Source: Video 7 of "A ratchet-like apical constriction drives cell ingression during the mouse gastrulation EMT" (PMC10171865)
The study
The authors film living mouse embryos cultured ex utero at mid/late-streak stage (E7.5). At the primitive streak, cells of the epiblast, an epithelium, leave the layer to form mesoderm (epithelial-to-mesenchymal transition). They measure the cells' apical surfaces over time.

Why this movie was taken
It follows a cluster of neighbouring cells at the streak, rather than single cells. The embryo expresses ZO-1-GFP, a tight-junction reporter that outlines apical surfaces; no mutation or drug treatment is described. Images are maximum projections of confocal z-stacks (1 µm steps), denoised and deconvolved, every 5 min for 115 min. Four panels show the same field: top left, ZO-1-GFP in inverted contrast (junctions dark), with coloured dots on followed cells; top right, segmented outlines with tracked cells in blue; bottom left, apical area (dark to white, 0-70 µm²); bottom right, rate of area change (red contraction, blue expansion, black near zero; ±3 µm²/min). Untracked cells are grey. A clock is printed; no scale bar is visible.

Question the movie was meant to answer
How does the apical area of each cell in a cluster change over time, and how do neighbours' changes relate to one another?

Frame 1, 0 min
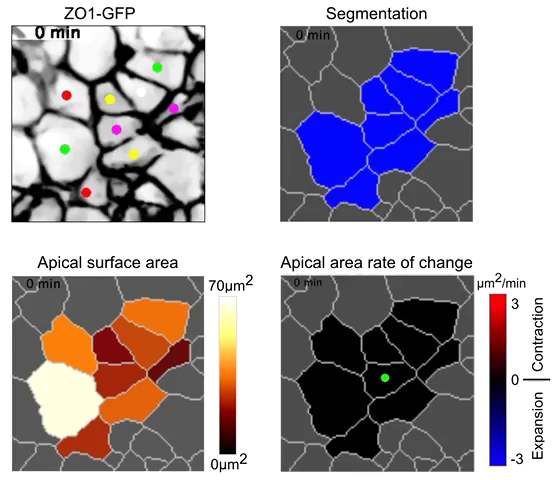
The mouse epiblast is a pseudostratified epithelium whose apical surfaces face the proamniotic cavity, each ringed by a tight-junction belt marked here by ZO-1-GFP. ZO-1 couples these junctions to cortical actomyosin, so a cell that tightens its ring narrows its apex. At the streak, leaving cells are known to shrink the apex, lose their apical junctions and exit basally through a degraded basement membrane into the mesoderm, while the remaining epithelium must stay sealed. ZO-1 reports only the apical part of this, not the cell body. The movie asks whether neighbours shrink together, take turns, or expand as others contract.

At the start, the cluster is an intact sheet with continuous junctions, but its nine followed cells are very unequal. One apex is near the top of the 70 µm² scale, while two small cells, one a narrow wedge, are probably below 20 µm². The small cells could be partway through constriction, or simply be recent daughters; the largest could be preparing to divide, since epiblast cells round up apically at mitosis. One frame cannot separate these. The uniform zero rate only means there is no earlier time point to compare, not that the cells are at rest.

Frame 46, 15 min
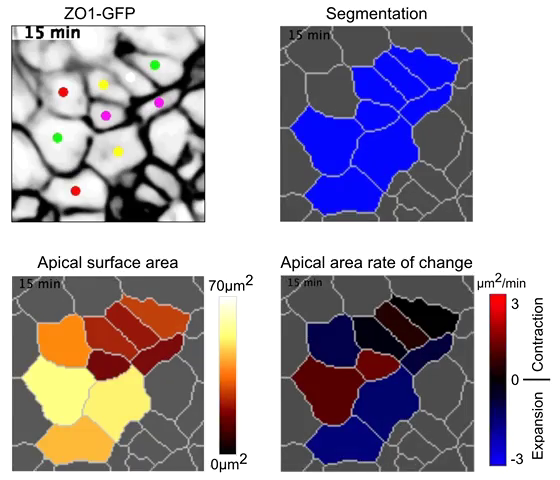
The cluster is not constricting as a unit: neighbouring apices are changing in opposite directions. The central cell steps down from about 23 to 16 µm², shrinking by 5 min, not shrinking at 10 and shrinking again by 15. That resembles the pulsed, ratchet-like constriction known in other epithelia, where actomyosin pulls and the smaller ring is then held. But in the fly ventral furrow pulses recur about every 85 s (PMC4445457), so 5-min steps would blur pulses that fast, and junctions are poorly resolved at 5 min. The upper cells also differ in timing: one contracts mainly by 10 min and then stalls while its neighbour shrinks more gradually.

The central cell's lower neighbour and the bottom cell beyond it expand throughout, from about 31 to 49 and 24 to 42 µm². They may be yielding to neighbours' pull, relaxing their own cortex, or rounding for mitosis; ZO-1 cannot distinguish these. The bottom cell's ring is indistinct at 5 and 10 min, so its early areas are less certain.

The two smallest starting cells have grown, the upper-middle one by about a third, so small size did not mark ongoing constriction. The largest loses about a fifth of its area, with no sign yet of division.

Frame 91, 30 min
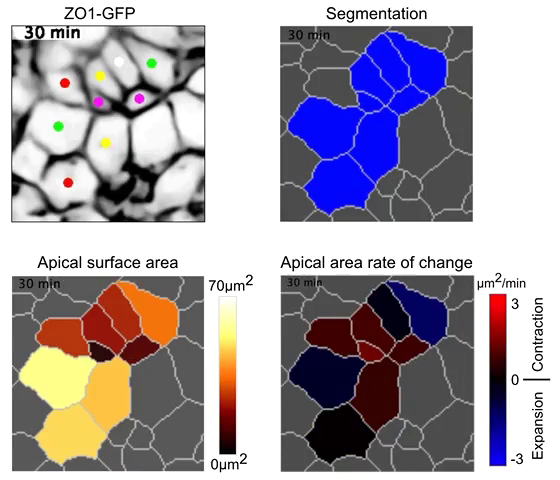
The central cell keeps stepping down toward a nearly closed apex. It contracts strongly by 20 min, slows at 25, then shrinks faster again, leaving about 6 µm² by 30 min. It never regains area between steps, which fits a ratchet and makes it the best candidate to leave, although ZO-1 cannot show whether its body has moved basally.

Its neighbours do not share that rhythm. The upper-left cell switches from expansion to steady contraction, and the small cell across the shared vertex begins shrinking clearly only around 30 min. The lower neighbour peaks near 52 µm² at 20 min and then contracts, so its expansion was reversible, while the bottom cell's expansion levels off near 46. The largest cell falls to about 47 µm² and recovers only to about 52, still below its starting area, so its shrinkage was not a committed constriction. The upper-right cell dips until 20 min, then expands as nearby cells contract, perhaps stretched by them or relaxing its own cortex. Several followed cells now converge near the shrinking apex, with ZO-1 dense at their shared vertex, which suggests the sheet is closing over it without a gap.

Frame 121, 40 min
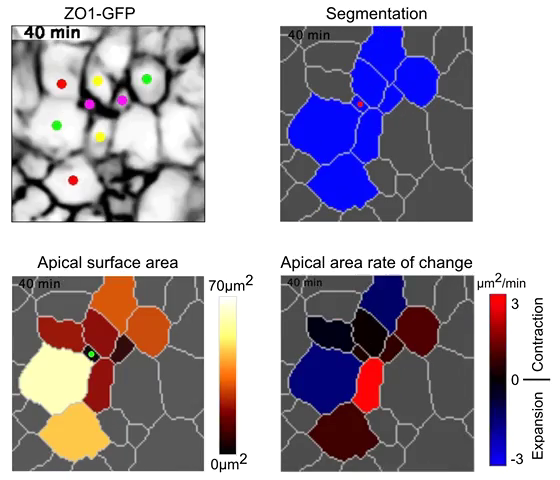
A second strong constriction is under way in the cluster as the first nears completion. The lower neighbour of the central cell, which had only begun to contract, drops from about 43 to 34 and then 20 µm², accelerating to nearly 3 µm²/min. Its ring stays closed, so actomyosin is probably tightening it rather than the junction breaking. Two intervals cannot show whether it will ratchet or rebound. The central apex slows as it approaches zero, with little area left to lose, and dense ZO-1 where its junctions crowd together.

Neighbours take up some of the space: the largest cell holds until 35 min, then expands from about 52 to 58 µm² as the lower cell contracts fastest, which could be passive stretch. The bottom cell, which also borders the lower one, does not expand. The small cell on the other side of the dense junctions shrinks slowly and steadily, while the upper-left cell contracts and then pauses. The upper-right cell reverses from expansion to contraction, becoming rounder, while its upper neighbour expands. Staggered timing argues against a shared pulse.

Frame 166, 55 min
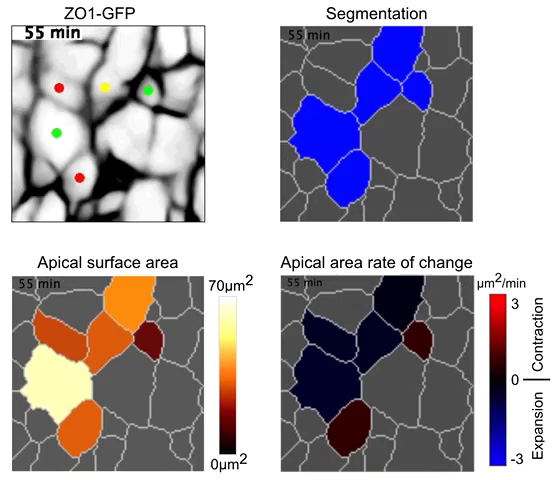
The cluster is losing cells from its apical surface one by one, as expected if they are ingressing. The central apex has closed by 45 min, and the lower neighbour and the small cell across the dense junctions are both gone by 55 min. They arrive differently: the lower cell collapses without a visible pause or rebound, from about 43 µm² at 30 min to under 2 at 50, whereas the small cell closes slowly. Pulsed ratcheting is therefore not obvious in every exit at 5-min sampling.

The sheet appears sealed, because surviving cells, including the largest and an untracked neighbour, meet along a continuous ZO-1 line where the lower apex vanished. The upper-middle cell expands from about 20 to 27 µm² as the central one disappears, and the upper-left cell, which had been contracting, regrows from about 19 to 27, but the largest barely changes while the lower cell finishes. No single neighbour takes up the lost area, which weakens my passive-stretch explanation.

The upper-right cell keeps shrinking to roughly 15 µm². The bottom cell contracts abruptly by 50 min, then slows, so its commitment is uncertain. ZO-1 still cannot show the bodies entering the mesoderm.

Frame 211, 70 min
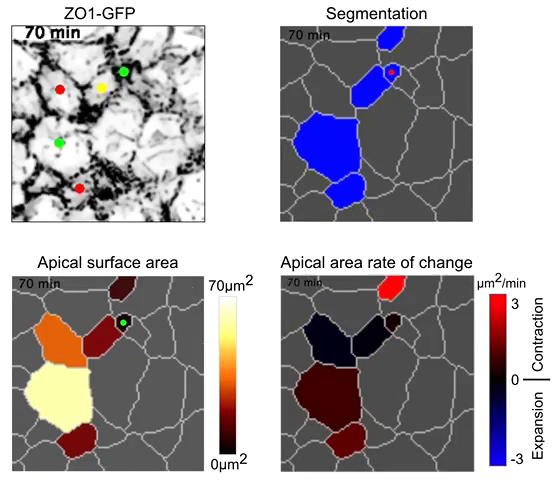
The cluster is now in a second wave of constriction, with four apices shrinking and all four losing area together between 60 and 65 min, although they start and slow at different times. The upper-right apex falls from about 15 to 6 µm² by 65 min, then slows near closure, ringed by dense ZO-1. Its upper-middle neighbour drops from about 30 to 17 µm² by 65 min, then holds. The bottom cell stalls at 60 min, then contracts again to about 17 µm². Both keep what they have lost, which fits ratcheting and makes the bottom cell a stronger candidate to leave.

The top cell instead accelerates without a pause, reaching about 8 µm², although it touches the field edge, so part of its apex may be cut off. The largest cell barely changes and the upper-left cell ends slightly larger, so constriction does not spread to every neighbour.

Where the lower cell left, the contact between the largest cell and the untracked neighbour loses visible ZO-1 over part of its length at 60 min and much of it at 65. The new junction may be thin or out of the projected depth; a real opening cannot be excluded. The broken ZO-1 at 70 min appears field-wide at once, so it probably reflects imaging or processing, not junction disassembly.

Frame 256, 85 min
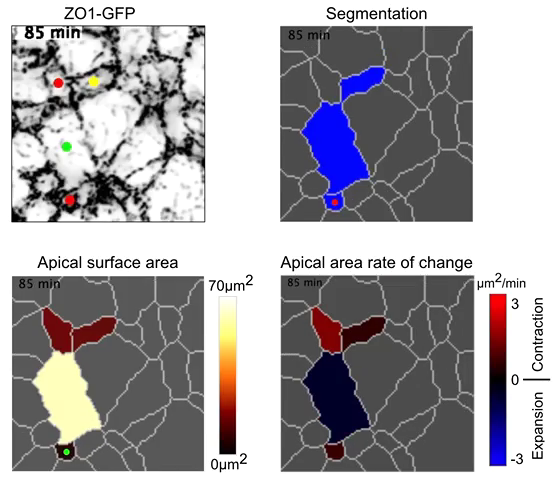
The second wave is now carrying more cells off the apical surface, still staggered. The upper-right apex is gone by 75 min, and the bottom cell narrows at every step, from about 17 to 5 µm², so its earlier stall was a pause and it is now a strong candidate to ingress. The top cell also disappears by 85 min, though at the field edge closure cannot be told from moving out of view.

The upper-left cell holds until 75 min, then halves to about 15 µm², so its earlier expansion was reversible and it may now be committing. Its upper-middle neighbour keeps its reduced area until 80 min before shrinking slightly, a long hold without rebound that fits a ratchet.

The largest cell keeps its area, near 60 µm², but elongates toward the closing bottom cell, so neighbours' exits probably reshape it more than they enlarge it. Its contact with the untracked neighbour, faint at 65 min, shows ZO-1 again at 75 and 80 min, so any interruption there did not last. Outlines around the cluster were continuous at those two times before fragmenting field-wide again, supporting an imaging or processing cause, although at 75 min ZO-1 was still punctate on the side of the field away from the largest cell.

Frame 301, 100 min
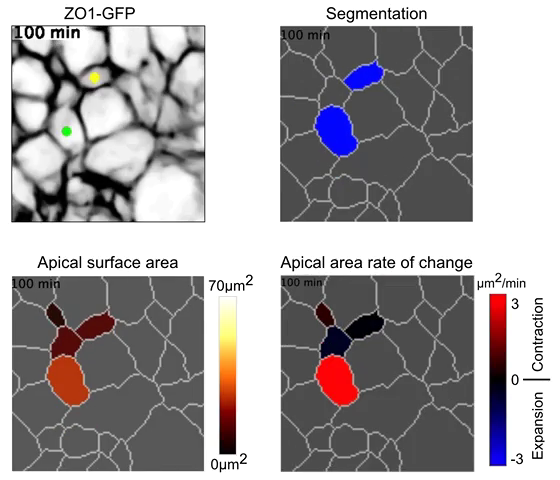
The largest cell, long the cluster's bystander, has begun a strong constriction and now drives a third phase of staggered shrinkage. Its apex falls from about 60 to 51, 41 and then 25 µm², accelerating at every step to about 3 µm²/min without pausing. It withdraws from the bottom cell's exit site and becomes a compact oval, as expected if its actomyosin is tightening the ring. Its long hold was therefore a delay, not a stable refusal to constrict.

The bottom apex closes by 95 min, confirming its loss from the surface. The upper-left apex narrows to about 5 µm², while the upper-middle one dips to about 11 at 90 min and then holds near 12.

A small apex of about 7 µm² appears at 90 min between those two and the largest cell, has a clear ZO-1 ring at 95, and grows to about 12 µm². It is probably the upper-left cell's daughter: the two areas at 90 min, about 10 and 7, nearly sum to the single area before, and it joins the measured set although untracked cells do not. Epiblast cells are known to divide near the apical surface (PMC3704669). A newly inserted apex is not excluded, because ZO-1 was fragmented at 85 min. The upper-left cell's loss at that step is thus largely partition, not constriction.

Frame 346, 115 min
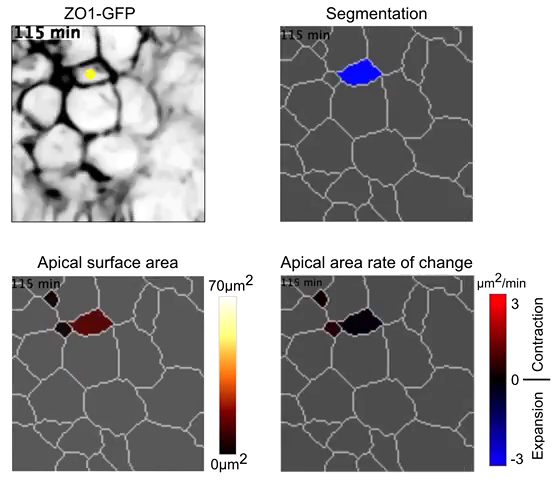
The largest cell completes the collapse it began after 85 min, falling from about 25 to roughly 13 and then 3 µm² before its apex is gone at 115 min. It lost about 60 µm² in 30 min with no visible pause, like the lower cell, so large apices here can close quickly, though 5-min sampling could hide short pulses. Its flanking neighbours now share a junction where it was, so the sheet probably sealed as it left.

The new small apex reverses from growth to contraction, shrinking from about 12 to 3 µm², while the upper-left apex creeps down to about 3 µm² without closing. If these two are sisters, both are constricting within half an hour of division. Dense ZO-1 surrounds the new small apex. The upper-middle cell keeps about 12-13 µm², beside shrinking neighbours: constriction is not simply contagious.

Of nine starting cells, six closed within view, one was lost at the field edge and two remain. Neighbours thus mostly leave asynchronously, some stepwise and some in one sweep, but ingression itself remains inferred. Blurred ZO-1 away from the cluster makes outlines there unreliable.

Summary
Epiblast cells at the streak tighten junction rings coupled to actomyosin, shrinking their apices while neighbours keep the sheet together. Ingression is the likely outcome, but ZO-1 shows only apical loss. The cluster began as nine unequal apices. The central cell shrank in steps with pauses from about 23 µm² and closed by 45 min. Its lower neighbour first expanded, then collapsed from about 43 µm² at 30 min. Both it and the small cell across the dense junctions were gone by 55 min. A second wave removed the upper-right apex by 75 min and the bottom one by 95 min; the top cell was lost at the field edge by 85 min. The largest cell held near 60 µm² until 85 min, then lost it all by 115 min. The upper-left cell probably divided by 90 min, and both resulting apices shrank to about 3 µm². Survivors met where apices vanished, so the epithelium probably resealed, although ZO-1 on the contact that replaced the lower cell was partly invisible at 60-65 min before returning by 75.

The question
The movie answers partly. Apical loss is mostly asynchronous: at 30 min neighbours contract and expand side by side, and exits are spread from 45 to 115 min. Across 5-min steps, the area changes of touching followed cells show no correlation (r about 0, as for non-touching pairs), and they move in opposite directions about half the time. Bursts can still coincide: four cells all shrink at 60-65 min. Some cells shrink by steps and hold, as the central cell does at 5-30 min; others fall without a visible pause, as the lower cell does at 30-50 min and the largest at 85-115 min. Neighbours' expansion accompanies some constrictions but not others, so no simple compensation rule emerges. This differs from the fly ventral furrow, where cells beside a ratcheted pulse are more likely to contract (PMC4445457), but pulses there recur about every 85 s, too fast for 5-min sampling. One cluster, some unreliable outlines and no myosin or basal marker leave coupling and cause open.

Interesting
The lower and bottom cells expanded about 1.7- and 1.9-fold before collapsing. Cortical relaxation, stretching by neighbours or mitotic rounding could precede commitment. The sequence is clear in the lower cell, and a single cell followed in another movie of this study also expands before it constricts; the cause is a guess. Imaging myosin, membrane and chromatin together, with laser cuts at junctions, would separate these.

The upper-middle cell started among the smallest, yet kept about 11-18 µm² from 65 to 115 min while neighbours closed, whereas the largest cell left. Small size alone therefore does not predict early exit here; a cell may need its own competence signal. I am fairly sure of the hold, not its reason. Longer tracking with EMT reporters such as Snail, and mosaic myosin inhibition, would test this.

A small apex appeared at 90 min beside the upper-left cell, grew to about 12 µm², then shrank to about 3. It is probably a daughter, since the two areas nearly sum to the parent's, and sisters constricting so soon after division would suggest that commitment can precede or survive mitosis. Confidence is moderate because junctions were fragmented at 85 min. Nuclear and membrane labels at 1-min intervals would decide.

